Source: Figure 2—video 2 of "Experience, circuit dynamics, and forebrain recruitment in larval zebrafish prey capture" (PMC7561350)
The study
The authors compare larval zebrafish previously fed live paramecia with siblings fed inert flakes, and relate hunting behaviour to brain activity.

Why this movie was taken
To map activity around eye convergence, the inward eye turn marking the start of prey capture. A 7–8 dpf Tg(NeuroD:GCaMP6f) larva (broad neuronal calcium indicator) was held in agar, eyes and tail free, facing a swimming paramecium. A single plane was imaged from above by spinning-disc confocal at 3.6 Hz. The movie shows one example fish, averaged over convergence events; its feeding history is not stated. Title cards show prey side, event number (n = 15 for prey on the right) and area labels: telencephalon, habenula, pretectum, optic tectum, cerebellum, hindbrain. Grey is the brain image; coloured pixels presumably mark calcium signal (no colour key visible). Below, orange and blue lines are eye angle (which eye is not stated), the vertical black line apparently marks the current time; scale bar 2 s. The caption says prey left, then right; the first usable frame is the right card.

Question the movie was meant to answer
Where and when does brain activity change around eye convergence, and does it depend on prey side?

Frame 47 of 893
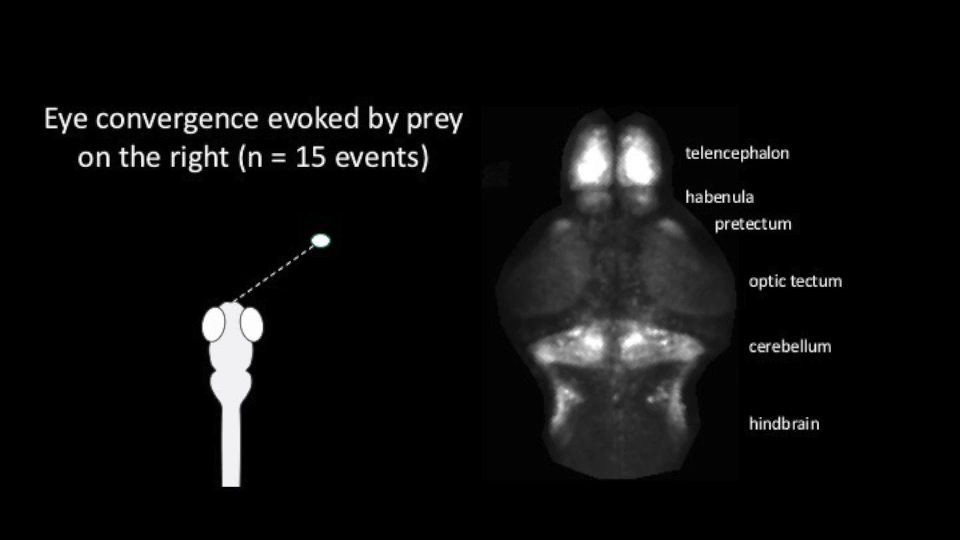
A larval zebrafish hunts by turning vision into a coordinated eye and tail movement. From other work, retinal axons cross almost completely, so prey on the right, seen mainly by the right eye, should first drive the left optic tectum and left pretectum. The tectum maps prey position; the pretectum includes a retinal target, AF7, tuned to prey-like small moving spots. Their outputs reach midbrain and hindbrain circuits that turn both eyes inward, widening binocular overlap ahead, and steer the tail. The cerebellum probably helps with coordination, while the telencephalon and habenula may adjust motivation or carry experience.

The experiment asks which neurons raise their calcium before, during and after convergence, and whether one side leads. At 3.6 Hz, about 0.28 s per image, and with GCaMP6f's slow decay, it can separate regional phases but not synaptic steps.

No response is shown yet: this is the title card for 15 averaged right-prey events, with no activity overlay or eye trace. The reference brain is roughly symmetrical, with bright telencephalon and cerebellum and a dim tectum. That pattern probably reflects indicator expression, cell packing and resting calcium in this plane, so the dim tectum need not be inactive.

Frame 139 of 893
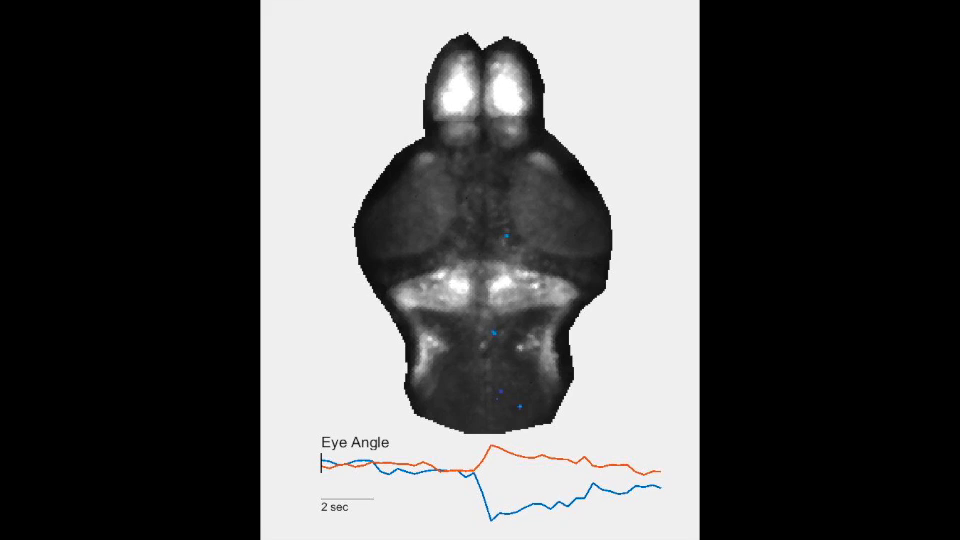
The larva is still at baseline, about 6 s before it converges its eyes, and its brain shows no organised response. Only a few isolated calcium pixels appear, in the midbrain near the midline and in the hindbrain, all on the right. They form no cluster, so they are probably spontaneous firing or noise that survived averaging, and their sidedness means little yet. Neither tectum nor either pretectum shows a prey response. The paramecium may be outside an effective viewing position, or its position may vary so much across the 15 events this early that responses average out.

The eye trace, drawn in full ahead of time, shows what is coming: both eyes swing in opposite directions within about 0.6 s, one farther than the other, then relax over some 6 s. The fast turn suggests a brief motor command, and the slow return suggests convergence is held and then fades, though averaging events of different duration would also produce a gradual decline.

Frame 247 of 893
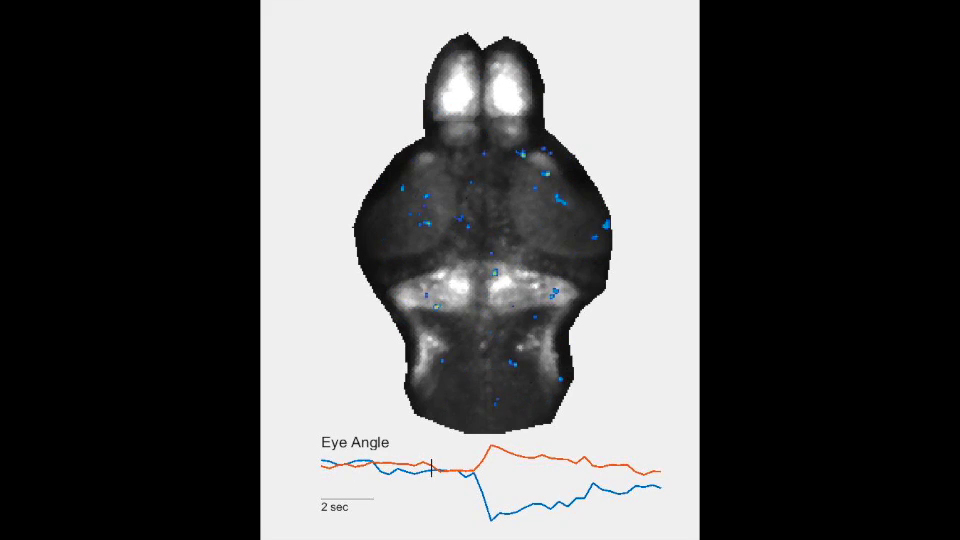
The larva's eyes have not yet converged, and for most of these 4 s its brain stays at baseline. Brief calcium signals appear in the telencephalon, tectum, cerebellum and hindbrain on both sides, but no cluster persists or spreads. This supports reading the earlier right-sided pixels as spontaneous firing or residual noise.

About 1.7 s before the eye turn, more small signals appear across the midbrain, in both tecta and around the right anterior tectum, near the pretectum. Visual neurons may be starting to respond to the paramecium, since sensory drive should precede the motor command. But this is a single moment, the signals are sparse, and the cerebellum and hindbrain flicker too. Nor does the left tectum, expected to lead for right-side prey, dominate. Variable prey position across events, or spontaneous tectal firing, could explain the pattern equally well. A true pre-convergence response should persist and consolidate as the eye turn approaches.

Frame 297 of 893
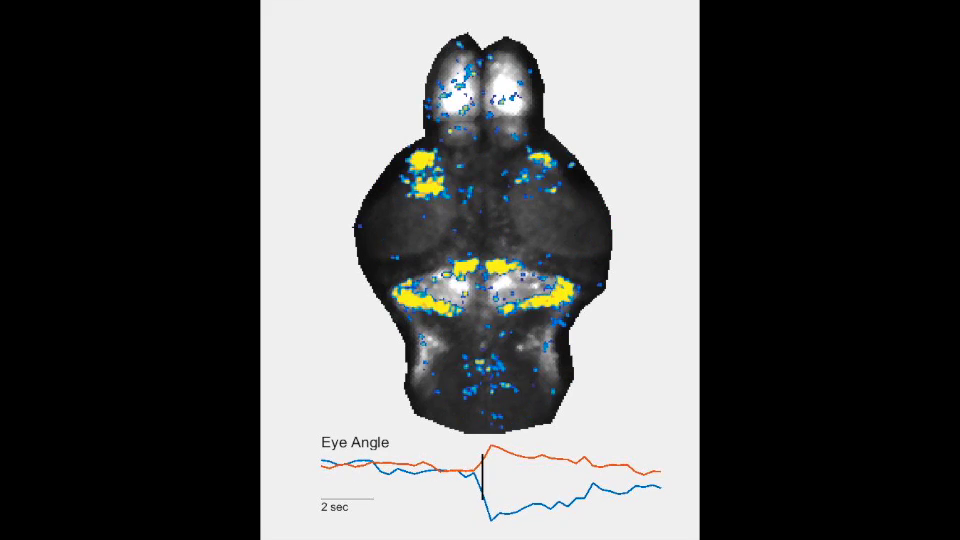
The larva is now mid-convergence, and the scattered signals of about 1.9 s ago have consolidated into an organised response. Calcium first gathered weakly around the right anterior tectum and in both lateral cerebellar edges, then on both sides. By the start of the eye turn, the left anterior tectum and adjoining pretectal region had overtaken the right, and within one more image they rose sharply. This left bias fits crossed input from right-side prey, but a command to turn toward the prey would look the same: in other larvae, pretectal neurons active at hunting onset lie mostly opposite the direction of the tail turn (PMC6783268). The rest of the tectum stays quiet; in known tectal maps the anterior end represents the space ahead (PMC7550190), so prey is probably near-frontal, which could also explain the right-side response.

The cerebellum rises almost symmetrically at its anterior midline and caudolateral margins, consistent with recruitment around the bilateral movement. Weaker signals appear in the midline hindbrain and in both telencephalic lobes. The build-up before the turn suggests sensory or preparatory drive, but the sharp rise may include motor signals, self-generated visual input or movement artefact along bright tissue edges.

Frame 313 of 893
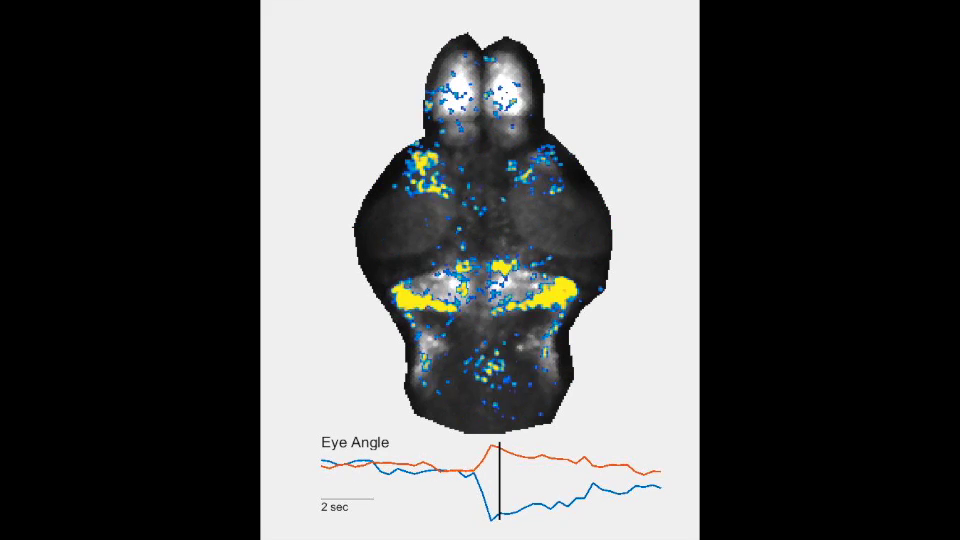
The larva has just passed peak convergence and still holds its eyes inward, while its visual and cerebellar responses separate in time. The left anterior tectum and pretectal region stay strong at the peak, then break into patches one image later, with the right side still weaker. The bias opposite the prey therefore outlasts the turn. The strong signal there covers only about three-fifths of its area at the peak, but a single image cannot tell falling drive from a brief dip, and GCaMP6f decays too slowly to show when firing changes.

The caudolateral cerebellum grows through the peak and is still extensive on both sides one image later, whereas its anterior midline clusters shrink. In the cerebellum, NeuroD marks mainly granule cells, so these may carry eye-position or movement feedback, though slow decay of a stronger response would look similar. Persistence argues against a brief movement artefact, but not a sustained tissue shift. A weak midline hindbrain cluster also persists, possibly motor-related.

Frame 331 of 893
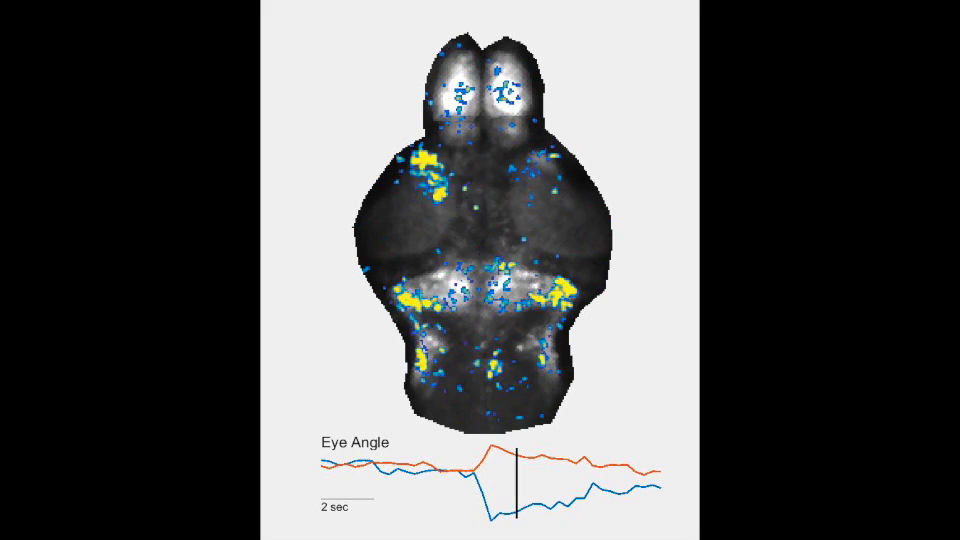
The larva's eyes are still well converged about 1 s after the peak, having lost about a fifth of their combined turn, mostly in one eye, but activity is now shifting between regions. Strong caudolateral cerebellar signals shrink on both sides to about two-fifths of their peak area and the anterior midline clusters nearly vanish. Strong cerebellar calcium therefore falls faster than eye position, so much of that response probably tracked the movement rather than the held posture.

The left anterior tectum and pretectal region instead recovers part of its earlier dip, settling into an anterior and a more caudomedial cluster, while the right fades to scattered pixels. This persistence suggests continued drive, perhaps from prey still in view, although slow indicator decay contributes.

Lateral hindbrain signals strengthen on both sides, much more on the left, and the midline cluster persists. These neurons may help hold the eyes or drive the tail, but tail movement is not shown, and a small tissue shift along the bright hindbrain edges could mimic the lateral rise.

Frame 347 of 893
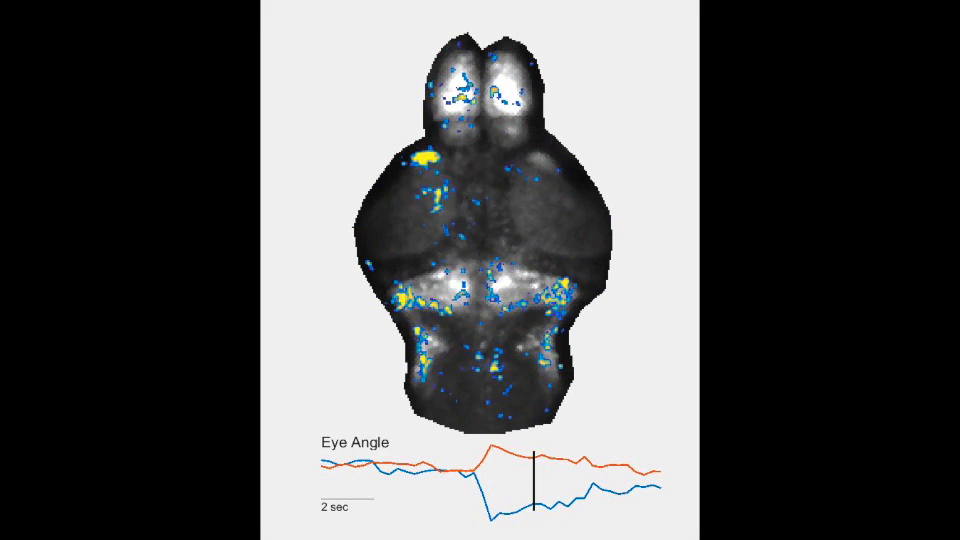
The larva's eyes are partly relaxed, keeping about two-thirds of their peak convergence 1.6 s after the peak, while its response narrows to a few persistent sites. The most anterior left cluster stays compact and strong as the caudomedial one thins and breaks up, and the right side nearly falls silent. The two left clusters therefore probably contain different populations. The lasting one mirrors a bright patch at the right anterior tectal edge, level with the pretectum label on the title card, so it is probably pretectal. Its persistence makes ongoing firing more likely than indicator decay alone, perhaps because prey remains in view, but a larger initial response could also outlast its neighbours.

The caudolateral cerebellum keeps fragmenting on both sides. Its strong signal has fallen to about an eighth of its peak area, proportionally more than eye angle, supporting a link to movement, although weaker calcium still covers about half the area it did and declines roughly in step with the eyes. Lateral hindbrain signals no longer grow, but they and the midline cluster persist, compatible with a role in holding the eyes. Telencephalic signals, which rose in both lobes with the turn, are thinning but have not returned to their sparse pre-turn level.

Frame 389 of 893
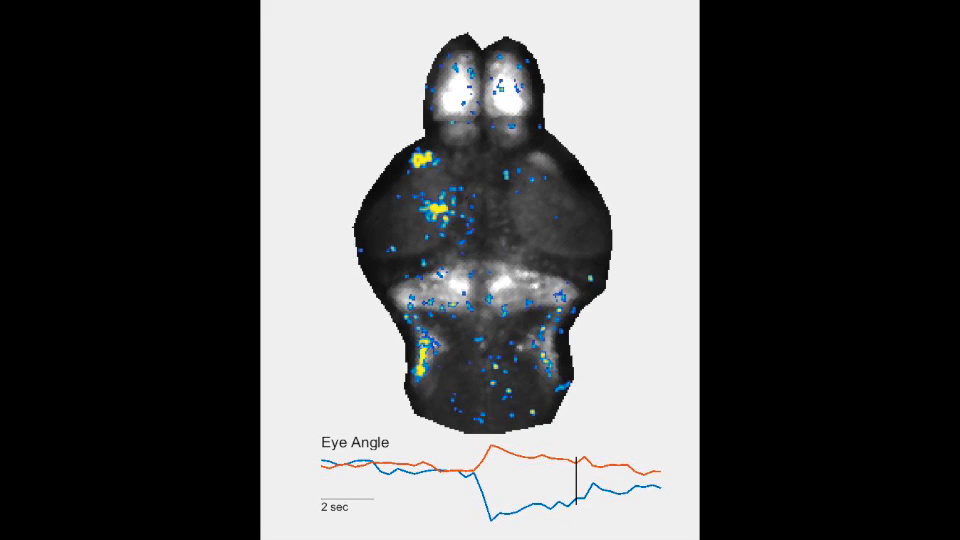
The larva's eyes are now relaxing, about 3.3 s after the peak, yet its left midbrain is active again. The caudomedial left tectal group faded to scattered pixels, then a compact cluster built up slightly farther caudally over about 1 s. A rise cannot be indicator decay, so these neurons received fresh drive. Known tectal maps place more temporal visual space caudally, so the paramecium's image may have moved that way, but recurrent tectal activity or a few of the 15 events could also explain it. The most anterior left cluster persists throughout while the right stays nearly silent.

Cerebellar calcium falls to scattered pixels, ending its movement-linked response. The lateral hindbrain dips, then strengthens on the left only, and the midline cluster disperses. My eye-holding suggestion for these sites therefore weakens: neither follows the eye angle. The left hindbrain signal may be lateralised steering or eye-position activity, although tissue rotation along that bright edge remains possible.

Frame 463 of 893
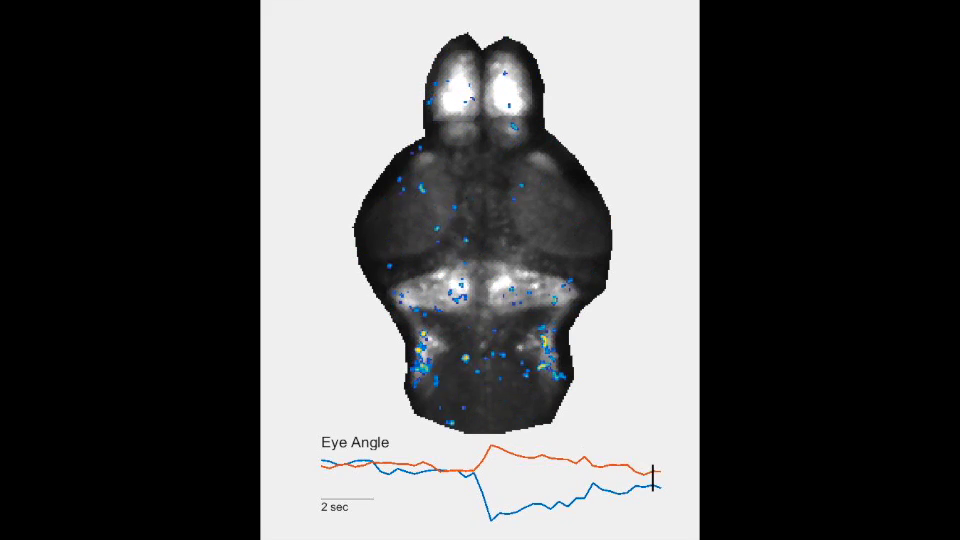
The larva's hunting episode is ending. About 6 s after peak convergence, one eye is back at its baseline angle and the other keeps about a quarter of its turn, while the left midbrain has fallen nearly silent. Its caudal tectal cluster did not spread or move farther. It broke up in place over about 2 s, so the late drive was probably brief, with slow indicator decay stretching its tail. The anterior left cluster faded too, with one small rebound, then vanished. Both outlasted the quickest step of eye relaxation, so neither simply follows eye angle. Prey leaving effective view or waning visual drive could explain the silence, as could events ending at different times.

The lateral hindbrain behaves differently: its left signal fluctuates and weakens while the right returns, leaving the sides nearly balanced. This weakens my left-sided steering idea, and activity with nearly relaxed eyes argues further against eye-holding; ongoing bilateral firing or edge movement remains possible. The cerebellum only flickers.

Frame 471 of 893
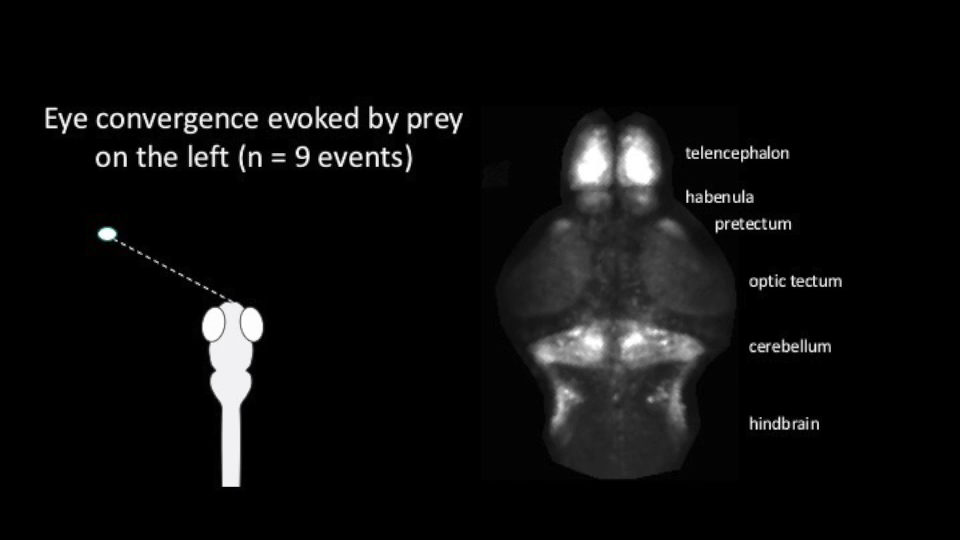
The larva's right-prey response has ended, and no new activity is shown yet: this card introduces the same averaging for prey on the left, from 9 events. It sets up the key control, because right-side prey alone could not separate a prey-side response from a fixed left-right difference in this brain, its labelling or the imaging plane.

If the earlier left bias depended on prey side, the anterior tectum and pretectal region should now respond more strongly on the right. A bias that stays on the left would instead point to a fixed asymmetry. A swap would fit crossed retinal input, but not prove it, because the larva probably also turns its tail toward the prey and turn commands would swap too. The caudolateral cerebellum should again respond on both sides if it follows the eye movement, while the lateral hindbrain should swap its left bias, which lasted several seconds, only if that was linked to prey side or steering. The late caudal tectal cluster deserves the same test. With fewer events averaged, random firing will cancel less well, so isolated pixels should carry even less weight.

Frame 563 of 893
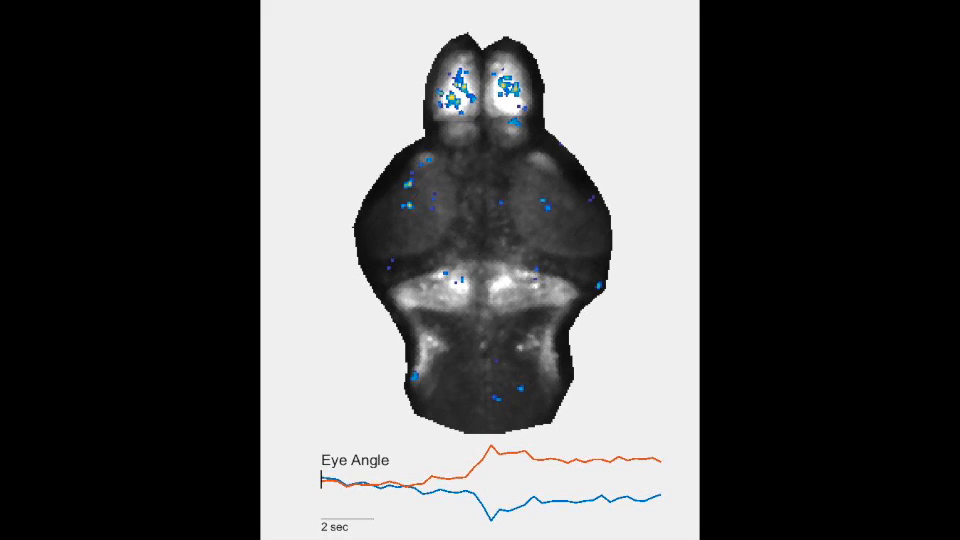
The larva is about 6.5 s from peak convergence toward left-side prey, and its visual areas show no organised response yet. The telencephalon is the exception, with clusters in both lobes and a small one at the right telencephalon-habenula border, whereas the matching right-prey baseline had only isolated midbrain and hindbrain pixels. This may reflect spontaneous forebrain activity or internal state, but in a single image a few of the nine events, or slight movement of this bright tissue, could produce it.

The midbrain has a few left anterior tectal pixels and fewer on the right, too sparse and early to test the predicted right-side bias.

The eye trace, drawn ahead, shows a small early inward turn, about a fifth of the final convergence, then the main turn over about 1 s. The eye that moved less for right-side prey now moves slightly more. In other larvae the eye opposite the prey usually turns farther (PMC4386024), so the reversal fits the change of prey side. The eyes relax to somewhat over half of peak convergence within 2 s, then hold a plateau to the trace's end. These episodes probably last longer than the right-prey ones, offering a better test of which neurons follow held eye position.

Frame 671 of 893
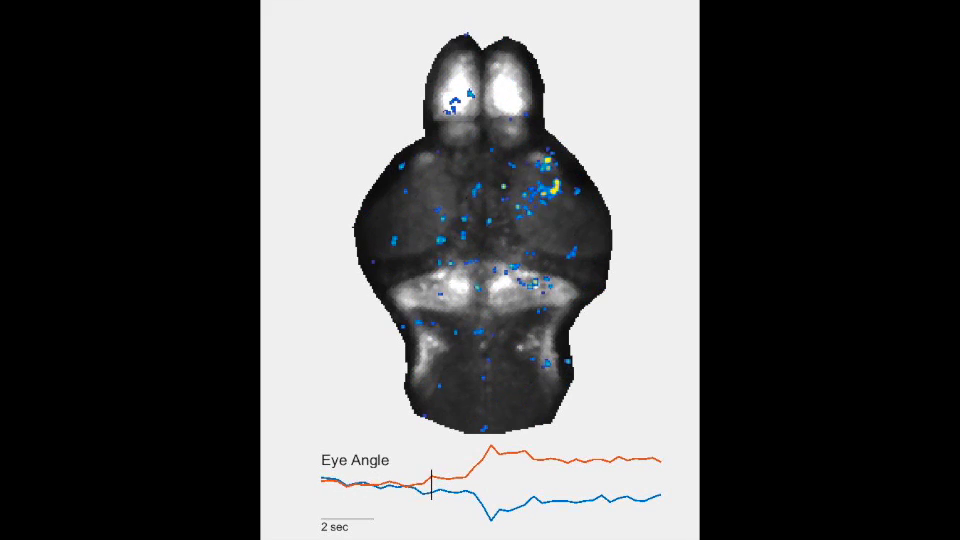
The right tectum has begun responding to left-side prey well before the main eye turn, reversing the earlier left bias. This weakens a fixed asymmetry and fits crossed retinal input. Weak left-sided midbrain signals flicker first, then about 4.2 s before peak convergence a strong compact cluster appears in the right tectum within one image and persists for more than 1 s. By 2.3 s before the peak, it has given way to signals farther forward and to the side, including a patch at the anterior tectal edge that mirrors the earlier left, possibly pretectal, site.

The first cluster precedes any lasting change in eye angle, and the cerebellum shows only scattered pixels, which favours visual drive over movement feedback. The forward component is less clear: it arises as the eyes make the small early inward turn, so it could reflect prey nearing the frontal field, an image shifted by the eyes, or a few events converging early. Successive populations or different events among the nine could also mimic a shift.

The telencephalic clusters mostly fade before the tectum responds, so they probably do not directly trigger it.

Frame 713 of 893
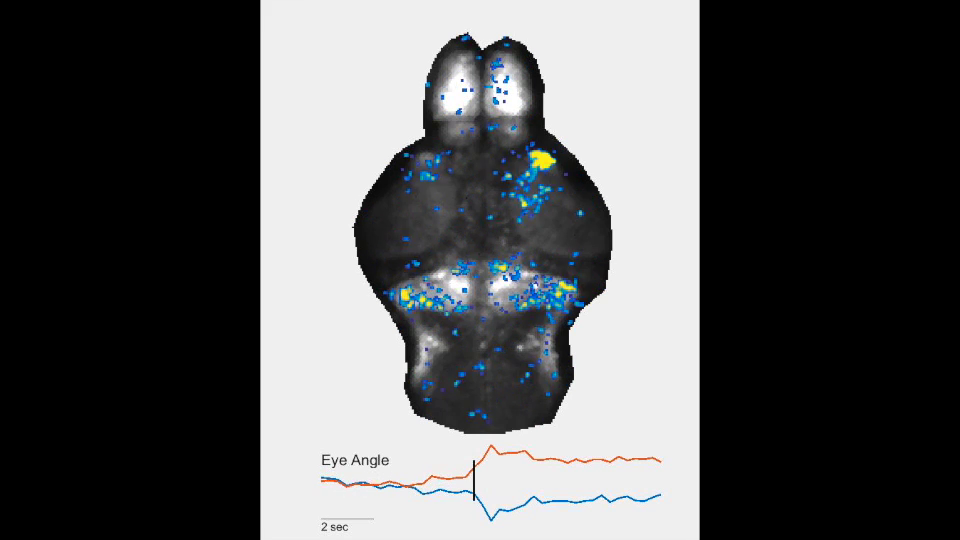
The larva is now turning its eyes in, about 0.6 s before peak convergence, and its visual response has led its cerebellar one. The compact right anterior patch, possibly pretectal, stayed small at first, then grew several-fold in the last 0.6 s or so before the main turn began and became the strongest site. This suggests building visual or preparatory drive, perhaps as prey becomes a better target; in other larvae, tectal assemblies and pretectal neurons become active before or with convergence (PMC4386024, PMC6783268). Indicator accumulation and variable timing among the nine events could also smooth a ramp.

Behind it, the lateral tectal cluster gave way to a more caudomedial group, which brightened before the turn and is now thinner. So my forward-shift reading was too simple: separate populations seem to take turns. The left anterior tectum shows only weak, late signals.

The cerebellum only flickered until turn onset, then rose sharply on both sides caudolaterally, with anterior midline clusters following. Its near symmetry despite reversed prey side, as predicted, supports a link to movement, but sampling every 0.3 s or so cannot separate motor command from feedback. The hindbrain shows only scattered signals, without a clear side bias.

